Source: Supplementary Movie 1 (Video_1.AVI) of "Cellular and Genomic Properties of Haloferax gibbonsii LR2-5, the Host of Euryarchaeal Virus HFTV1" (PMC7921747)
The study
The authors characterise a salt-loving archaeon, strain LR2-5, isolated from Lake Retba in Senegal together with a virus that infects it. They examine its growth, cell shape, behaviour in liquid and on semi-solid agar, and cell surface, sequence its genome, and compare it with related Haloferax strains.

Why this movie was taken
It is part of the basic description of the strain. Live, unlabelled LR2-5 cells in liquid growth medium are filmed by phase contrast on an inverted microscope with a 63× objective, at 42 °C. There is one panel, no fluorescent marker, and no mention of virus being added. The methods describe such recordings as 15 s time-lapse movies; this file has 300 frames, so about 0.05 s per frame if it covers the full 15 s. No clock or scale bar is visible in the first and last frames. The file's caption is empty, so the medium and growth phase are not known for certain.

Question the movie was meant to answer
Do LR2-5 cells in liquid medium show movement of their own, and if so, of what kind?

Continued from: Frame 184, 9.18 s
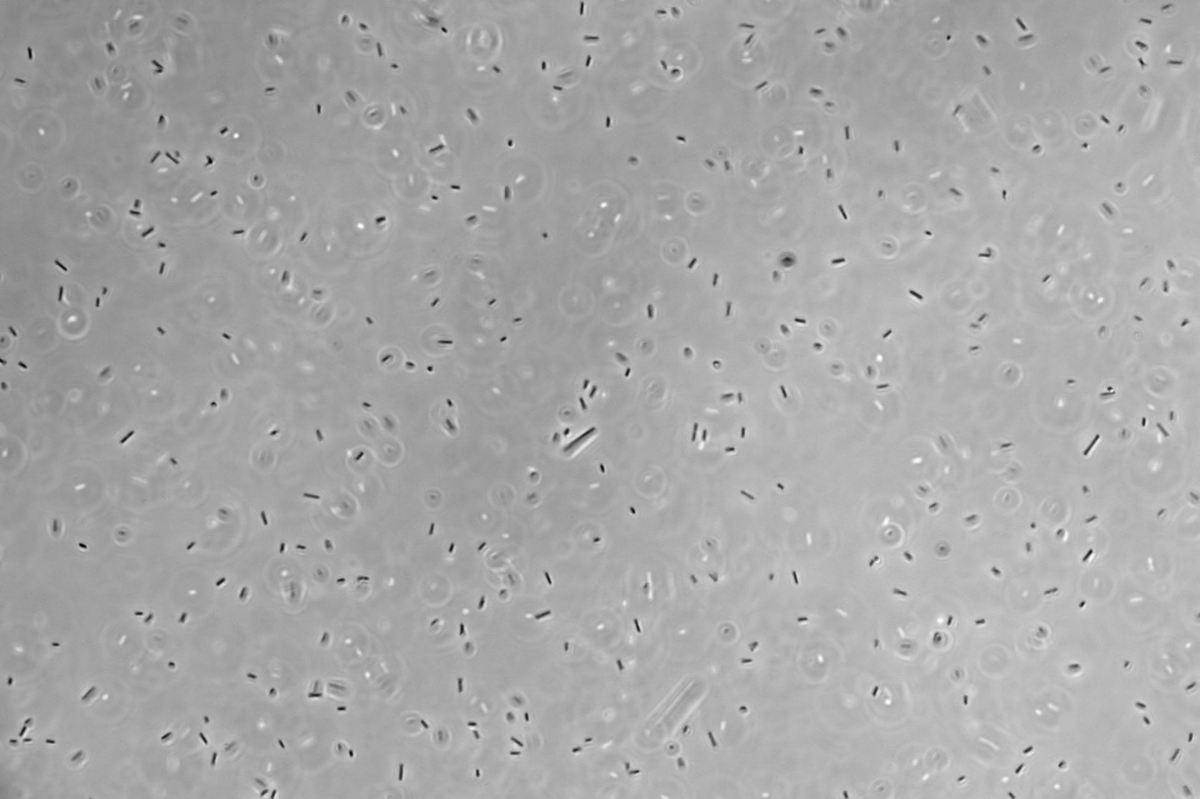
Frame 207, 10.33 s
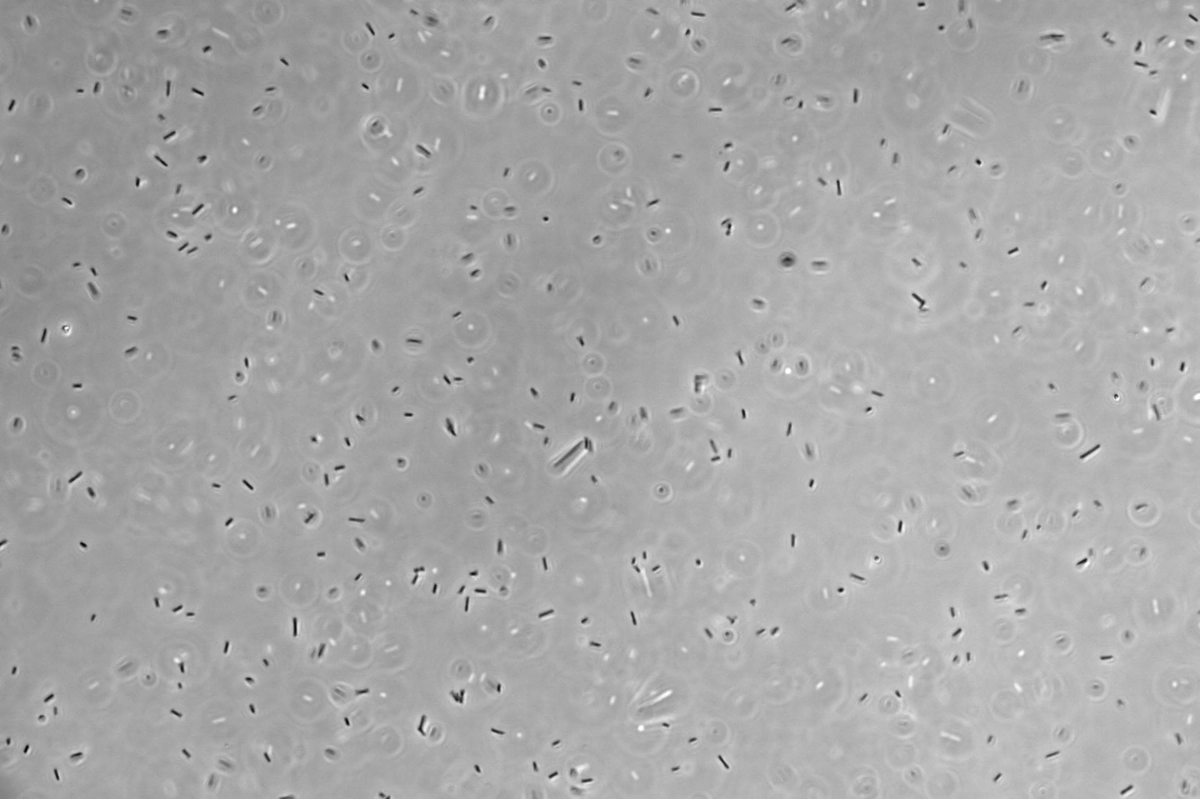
The LR2-5 cells keep swimming, and three rods reverse within a short distance of one another. Well below and to one side of the focused long object, an upright rod advances about one body length, slows to a stop near 9.7 s, then backs up nearly two lengths along the same axis without turning round. A longer rod nearby runs sideways two lengths, stops near 9.8 s and retraces most of its path. Just below the object, a short rod does the same at almost the same time. Switching of archaellar rotation, known from other haloarchaea, would do this. The three start from different headings, so flow cannot explain them, and the coincidence is probably chance.

Nearby, two rods run side by side for about three lengths while another creeps the opposite way, bringing several cells together. These separate headings make chance crossing a sufficient explanation for the new cluster.

A rod also reaches the focused object's upper end and stays there for the last 0.2 to 0.4 s; it may be obstructed, briefly attached or only overlapping. The defocused object turns by roughly 20° and its outline shortens into a fan, so it is tilting in depth. A bright, out-of-focus spot sits at its lower end, and contact there remains unproven.

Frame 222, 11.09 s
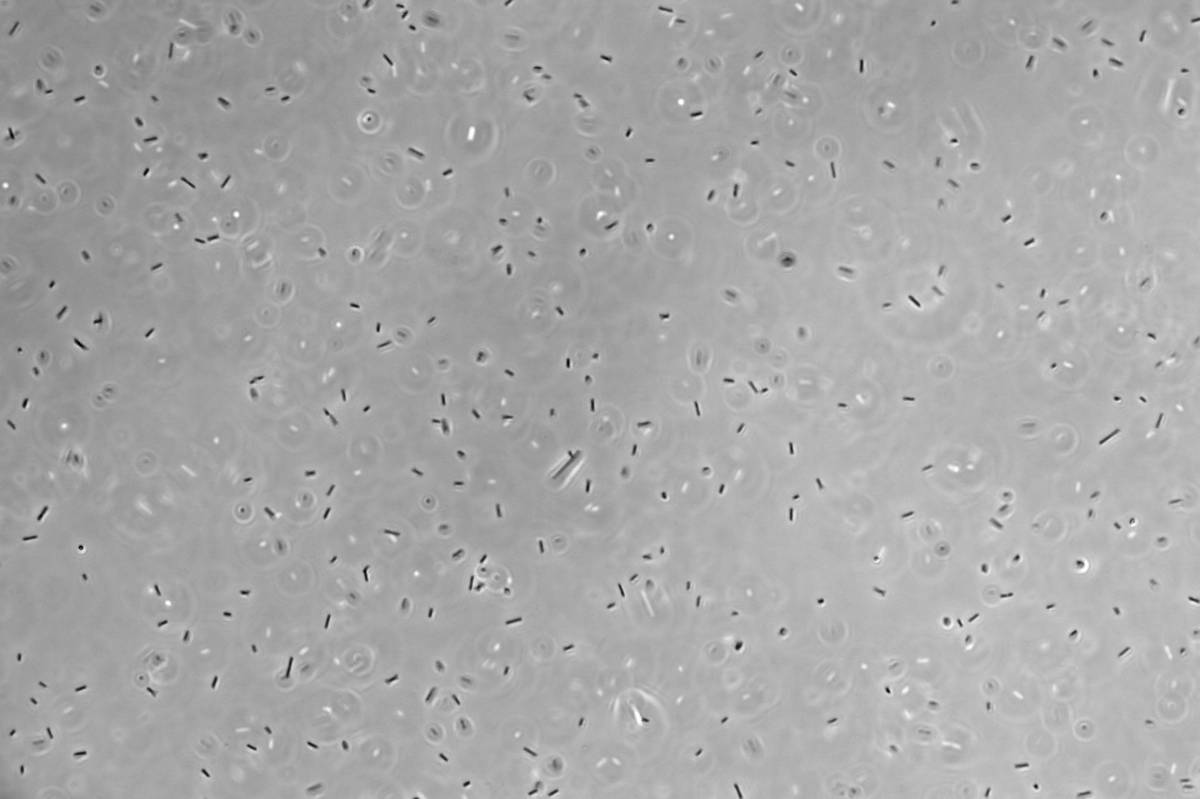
The LR2-5 cells keep swimming, and last interval's encounters mostly prove temporary. The dark shape at the focused long object's upper end resolves into at least two rods; one leaves along its own axis for about three body lengths, so lasting attachment does not explain its stop. A short rod then appears to cross that object, probably passing above or below it. Further down, a tight, overlapping pair separates within about 0.4 s, while a looser group nearby remains crowded.

Between the objects, two upright rods travel the same way at steady but unequal rates, about three lengths versus just over one, while a third runs sideways two lengths. Different archaellar output or tilt in depth could explain this. I see no clear reversal in this short interval.

The defocused object is now steeply tilted in depth: its outline is short and its fringes spread as a fan. Seen this way its axis sweeps by more than 80° in 0.75 s, a large apparent turn that needs only a modest movement of a nearly end-on body. The sweep is well under way before the dark swimmer beside it overlaps its tip, so that swimmer did not start it. The focused object also loses contrast as it drifts out of the focal plane.

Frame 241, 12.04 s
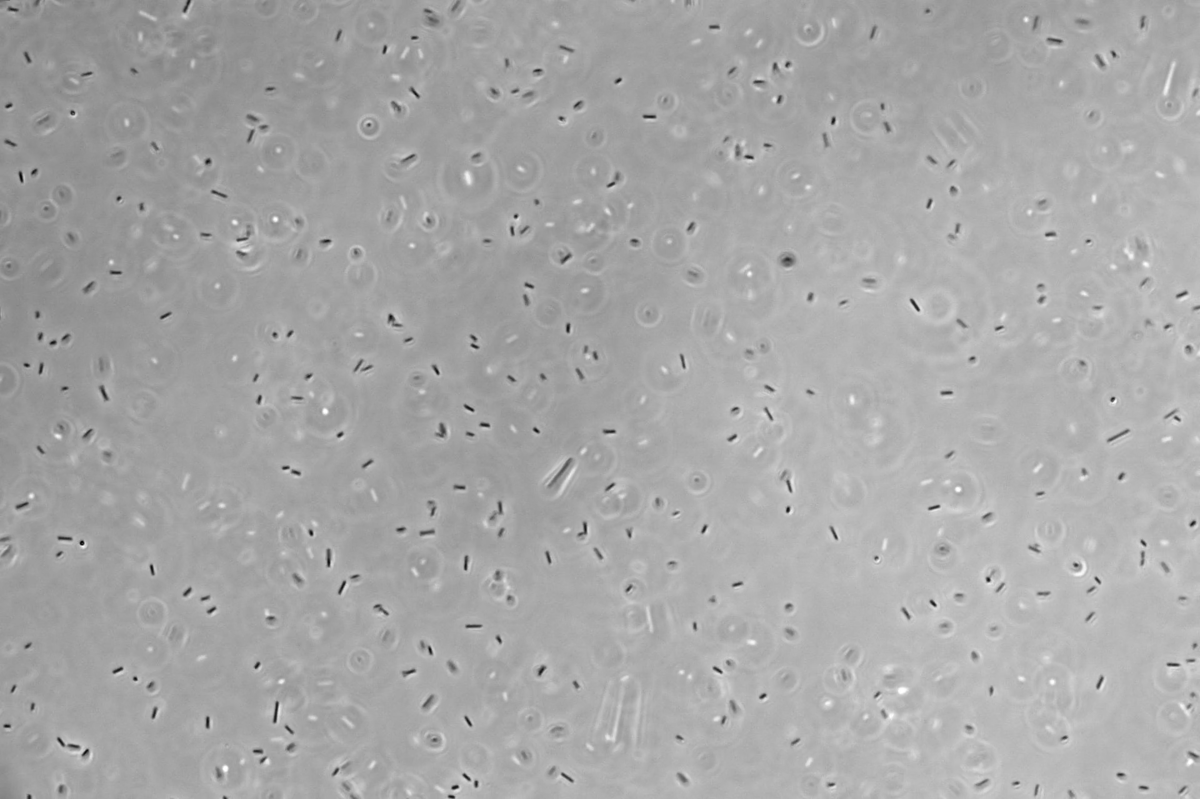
The LR2-5 cells keep swimming, and stationary cells now act as places where swimmers pass. Between the focused long object and the field edge farther from the dark speck, an irregular dark cluster turns out to be one thick rod that holds its position while smaller cells cross it in turn: one leaves by about two body lengths, the thick rod is briefly alone near 11.9 s, and another then overlaps it. Chance crossing explains this without adhesion.

Lower down, a small part of the crowded group does persist: a compact cell and a blurred, ringed neighbour keep their places as the rods around them leave, one upright rod creeping off by just over one length. Idle neighbours at different depths, pilus-mediated adhesion or incomplete separation after division could explain this pair.

Below that group, a rod runs sideways about two and a half lengths while its axis levels, and a longer cell advances nearly two lengths while swinging upright. Both steer without reversing.

The defocused object's outline lengthens, its converging fringes become nearly parallel, and its axis comes to rest near upright, still moving after the overlapping swimmer has gone. It has tipped through depth and lain flatter again, so its fast sweep need not be a planar turn. The focused object drifts about one length.

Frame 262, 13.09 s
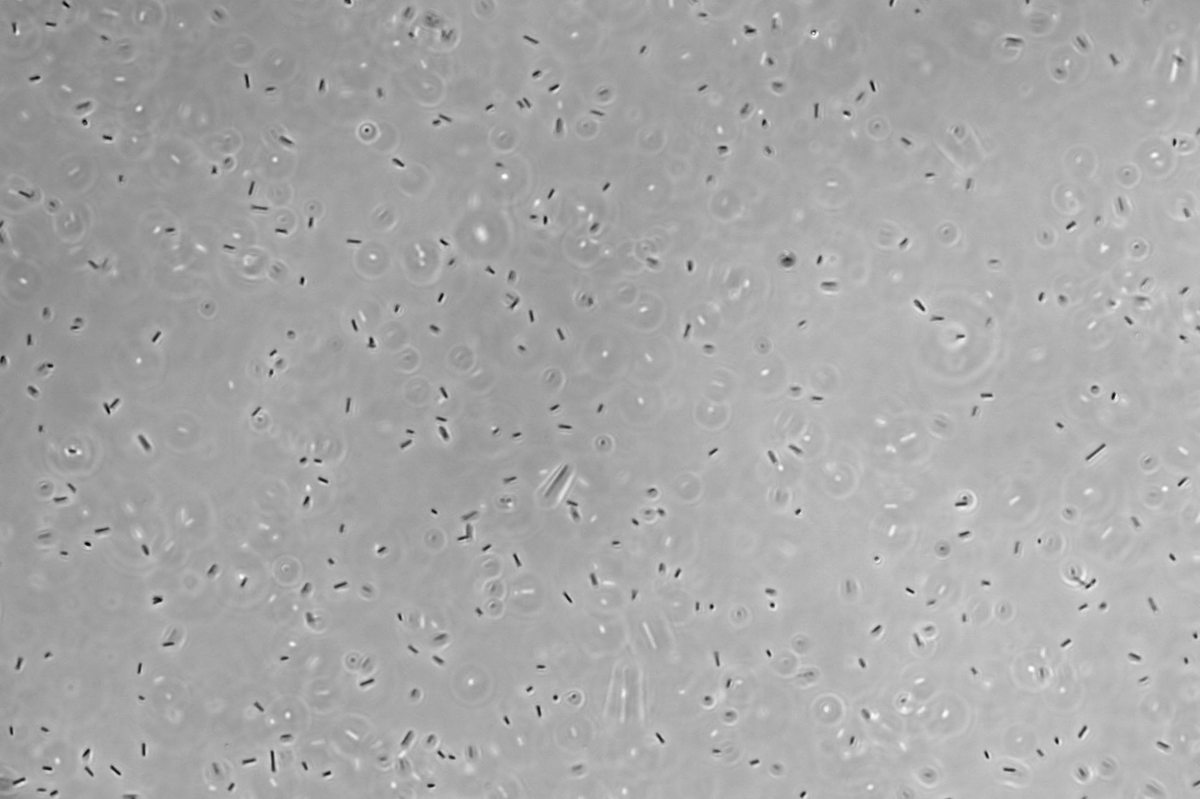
The LR2-5 cells keep swimming, and the two stationary places in this part of the field now differ. At the thick rod between the focused long object and the far edge, a small neighbour leaves sideways, then two swimmers approach from the opposite side, one covering about three lengths and overlapping it. Passing cells repeatedly overlap this rod, and chance encounters explain that without pilus-mediated adhesion.

The lower group does not break up. Three cells stay side by side for the whole second while all blur into rings, so they share a slow movement through depth and none swims. They may be idle or non-motile neighbours; a loose attachment is possible but not shown. Just above them, two overlapping sharp rods part within about 0.5 s.

Above the thick rod, a parallel pair splits, one rod heading up and the other down, the latter swinging upright as it runs. Another rod gains over three lengths in nearly equal steps, suggesting steady archaellar thrust. Well above, a slightly blurred rod runs about one and a half lengths, stops near 12.7 s and backs up as far: a reversal.

The focused object drifts about one length. The defocused one shifts one to one and a half lengths and its fringes converge again, consistent with rocking in depth.

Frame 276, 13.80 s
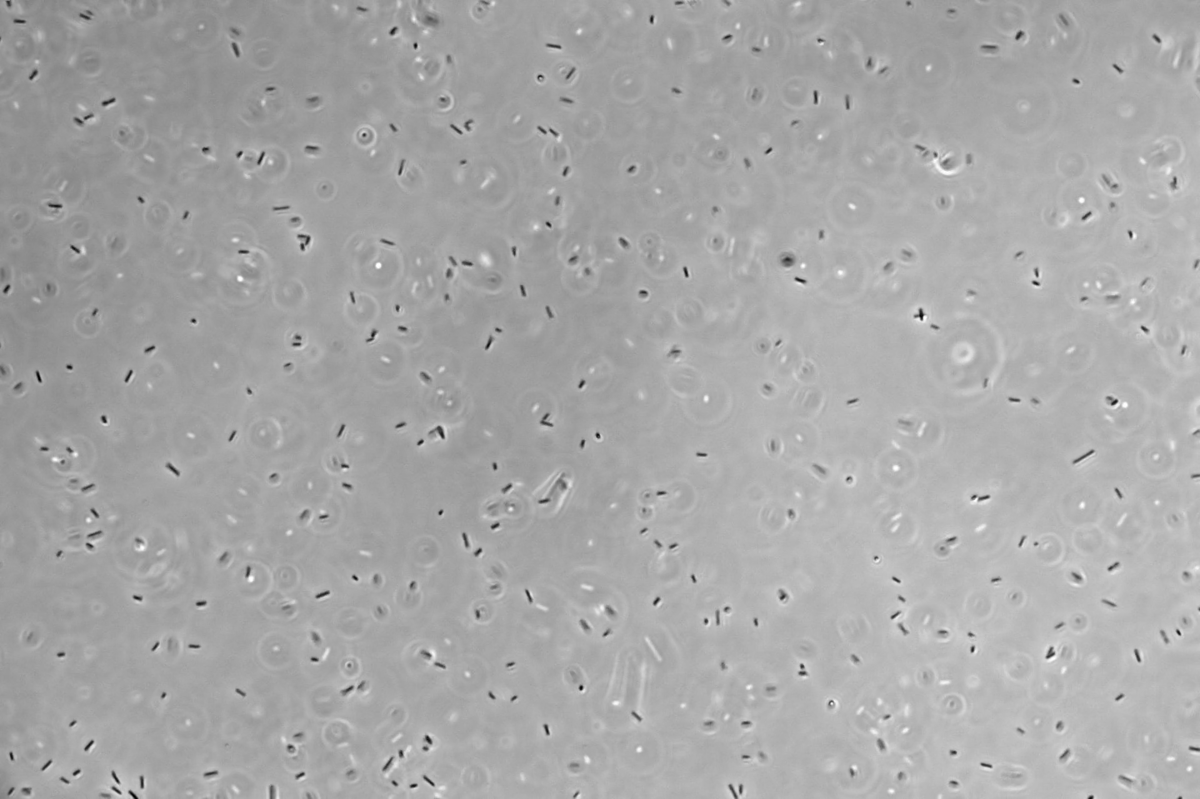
The LR2-5 cells keep swimming, and close neighbours now take three different headings at once. Below the large out-of-focus ring near the dark speck, one rod runs sideways for about two and a half body lengths in nearly equal steps, an upright rod behind it climbs a similar distance, and a third comes toward the first from the far side. Shared flow cannot produce that; archaella working independently on each cell probably do.

Another rod leaves the ring's centre and swims about two lengths toward a thicker rod that is already close to a small neighbour. The thicker rod barely travels but swings upright, and its outline merges with the neighbour's into a small cross. Contact or passing at another depth could explain this, and adhesion is not shown. Farther toward the field edge, two more rods converge, overlap and begin to part. Well below the ring, a rod advances about one and a half lengths, stops near 13.6 s and starts back on the same line.

Above the ring, a body several cells long tips nearly end-on twice, near 13.4 and 13.8 s, showing as a crescent each time. That is fast for thermal turning at this length, so its own thrust or pushing by swimmers is possible. Both original long objects only rock slightly.

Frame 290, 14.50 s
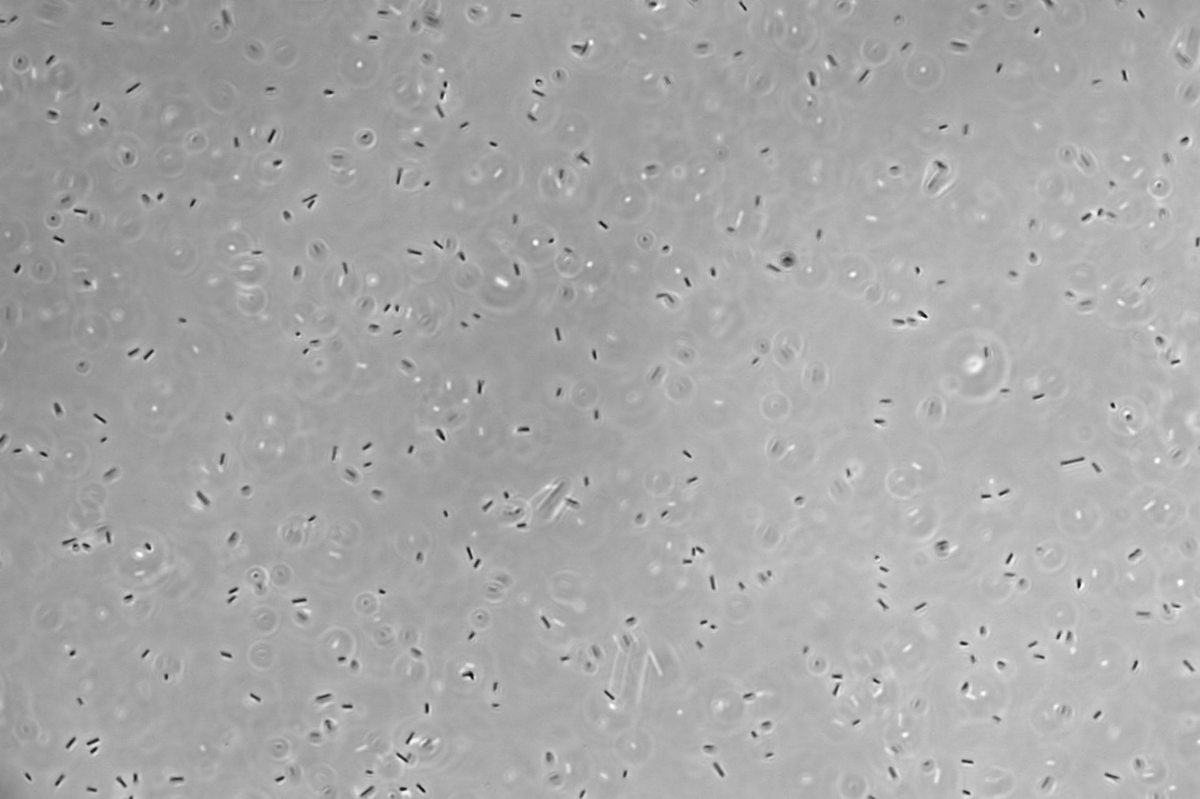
The LR2-5 cells keep swimming, and the small cross beside the large out-of-focus ring opens into a loose row of three rods, one leaving sideways by about one and a half body lengths. Chance overlap explains that cross without adhesion. Just below the ring, two rods meet nearly head-on, slide past side by side and part, each covering about two lengths without turning back. An upright rod climbs two to three lengths across the ring, and another travels sideways about as far in almost equal steps, as expected from steady archaellar thrust. Near the dark speck, one rod does reverse: it climbs one length, stops near 14.2 s and returns about one length without turning round.

A long, dark rod toward the field edge levels by roughly 20° while a short swimmer approaches its end. The turn begins before they meet, so contact did not start it.

Above the ring, the bright crescent opens into an elongated outline within 0.2 s, then swings upright and back, so the same long body keeps turning through depth; its identity is unclear. Of the original long objects, the focused one drifts nearly one length and the defocused one barely moves.

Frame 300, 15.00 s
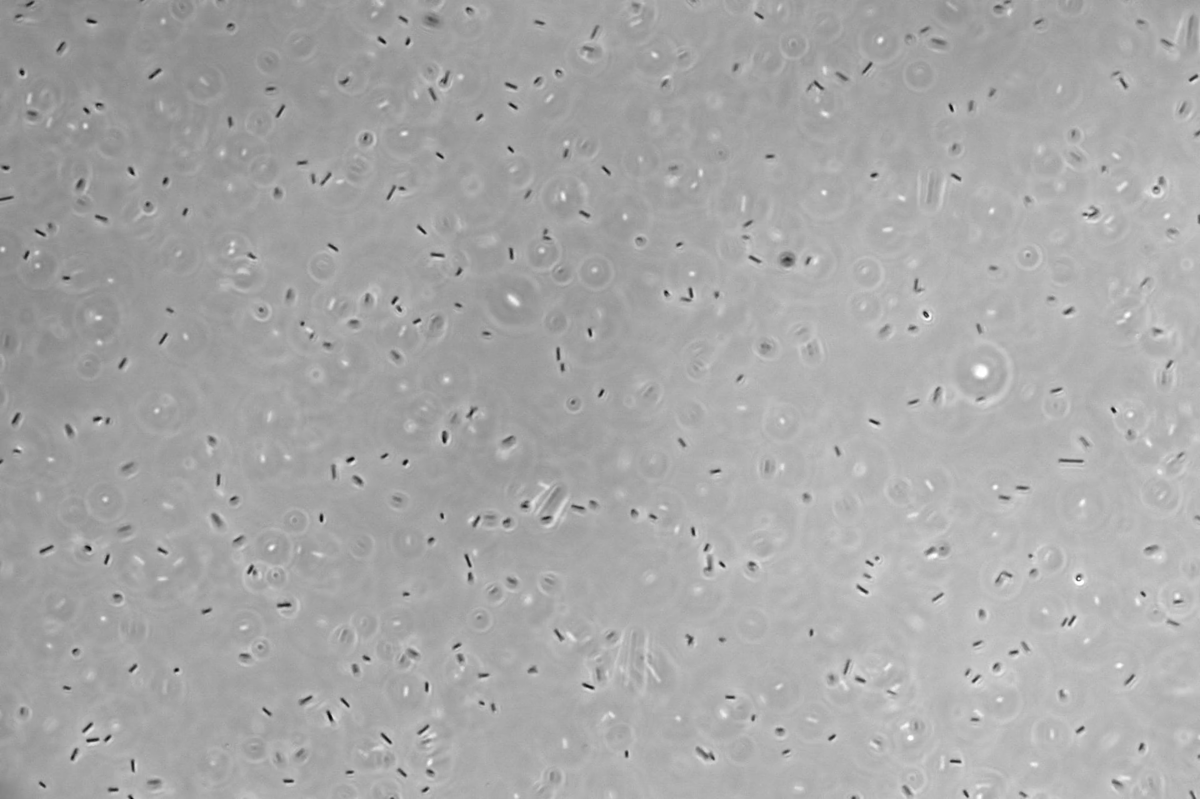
The LR2-5 cells are still swimming as the movie ends, with neighbours choosing direction and pace independently. Below the large out-of-focus ring, one rod runs sideways for about two body lengths in near-equal steps while the rod beside it creeps less than one length the opposite way. The upright rod climbing across the ring continues past its edge. Near the dark speck, the rod that had just reversed runs on in its new direction for more than two lengths, so its backing up was a true change of swimming direction rather than a brief recoil. Farther down, three cells of a short column move the same way while the uppermost barely shifts, so shared headings need not mean flow.

The short swimmer passes the long, dark rod's end and leaves without sticking, while that rod finishes levelling. A rod below turns into a compact profile with a bright centre in place, probably tipping end-on or moving in depth.

The long body above the ring swings upright again; both original long objects hardly move. Overall, the movie shows self-propelled runs along the cell axis, gradual turns and occasional reversals without turning round, probably archaellum-driven. Lasting adhesion is unproven.

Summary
LR2-5 lives as separate rods suspended in hypersaline medium, and most of those near focus swim. Archaella, rotary filaments known from other haloarchaea, probably drive them but are too thin to see here. From 0 to 15.0 s rods run in independent directions at roughly three body lengths per second (times assume 0.05 s per frame), with their heading typically within about 10° of the cell axis. Of the rods followed for 2 s or more, over four in five exceed two lengths per second and about one in twenty stays below one. Many leave the focal plane, so they swim in three dimensions. Rods steer gradually while advancing, and they also reverse: many stop and back up along nearly the same axis without turning round (for example near 0.75, 2.1, 4.0, 6.0, 8.7 and 9.7 s). Well-isolated cells show about one clear reversal per 20 to 25 s of tracking, a lower limit because crowded and brief events are missed. Most meetings end in separation. One stationary thick rod is repeatedly crossed by swimmers around 12 s, and three non-swimming cells lower down stay near each other from about 12 s to the end while slowly loosening. The focused long object drifts about ten cell lengths, turns within a range of about 35° and leaves focus after about 10 s. The defocused one moves along its axis for about 11 cell lengths at near swimming pace until 4.5 s, stops, tips through depth around 10 to 12 s, then partly returns.

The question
The movie clearly answers that LR2-5 cells move on their own in liquid, by swimming in sustained runs. Runs along the cell axis, near head-on passes (around 5.4 and 14.5 s), stationary cells beside runners (2.3, 9.2 s) and a mean velocity near zero over all cells rule out Brownian motion or shared flow as the main cause. Near-immobile cells drift only about 0.2 lengths per second.

The kind of movement is largely answered too: run and reverse with gradual turns. A *Haloferax* isolate tracked in three dimensions also runs and reverses, with mean runs of about 15 s (PMC7478972), and wild-type *H. volcanii* reverses often, while cells lacking CheW swim almost straight (PMC6509185). Pause-like stops remain ambiguous, since tilting in depth looks similar. The filaments, motor and any chemotaxis are not visible.

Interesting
1. Neighbouring cells differ widely in speed, from about one to four lengths per second. This could reflect archaellum number, motor state or swimming angle. I am confident of the in-plane difference, not its cause. Three-dimensional tracking of the same cells, electron microscopy of archaella and an archaellin deletion would test it.

2. Reversals are spread through the movie, while most turns between them are gradual. Motor switching probably makes the reversals and thermal rotation the gradual turns. I am confident that cells reverse, less so of the rate, because most tracks are shorter than a typical run. Minutes-long tracking, with wild type compared with *cheY* or *cheW* deletions, would give switching rates.

3. Several long, straight bodies drift and turn among the swimmers, including others that appear later between the two original ones and near the upper edge of the field. They could be filamentous cells, perhaps blocked in division, or salt crystals. Lengthwise travel at swimming pace hints that the defocused one is a swimming filament, but pushing by cells or flow at its depth is not excluded. Membrane and DNA stains, polarised light and dilution in undersaturated medium would distinguish these, and tracking against passive beads would show whether they swim.

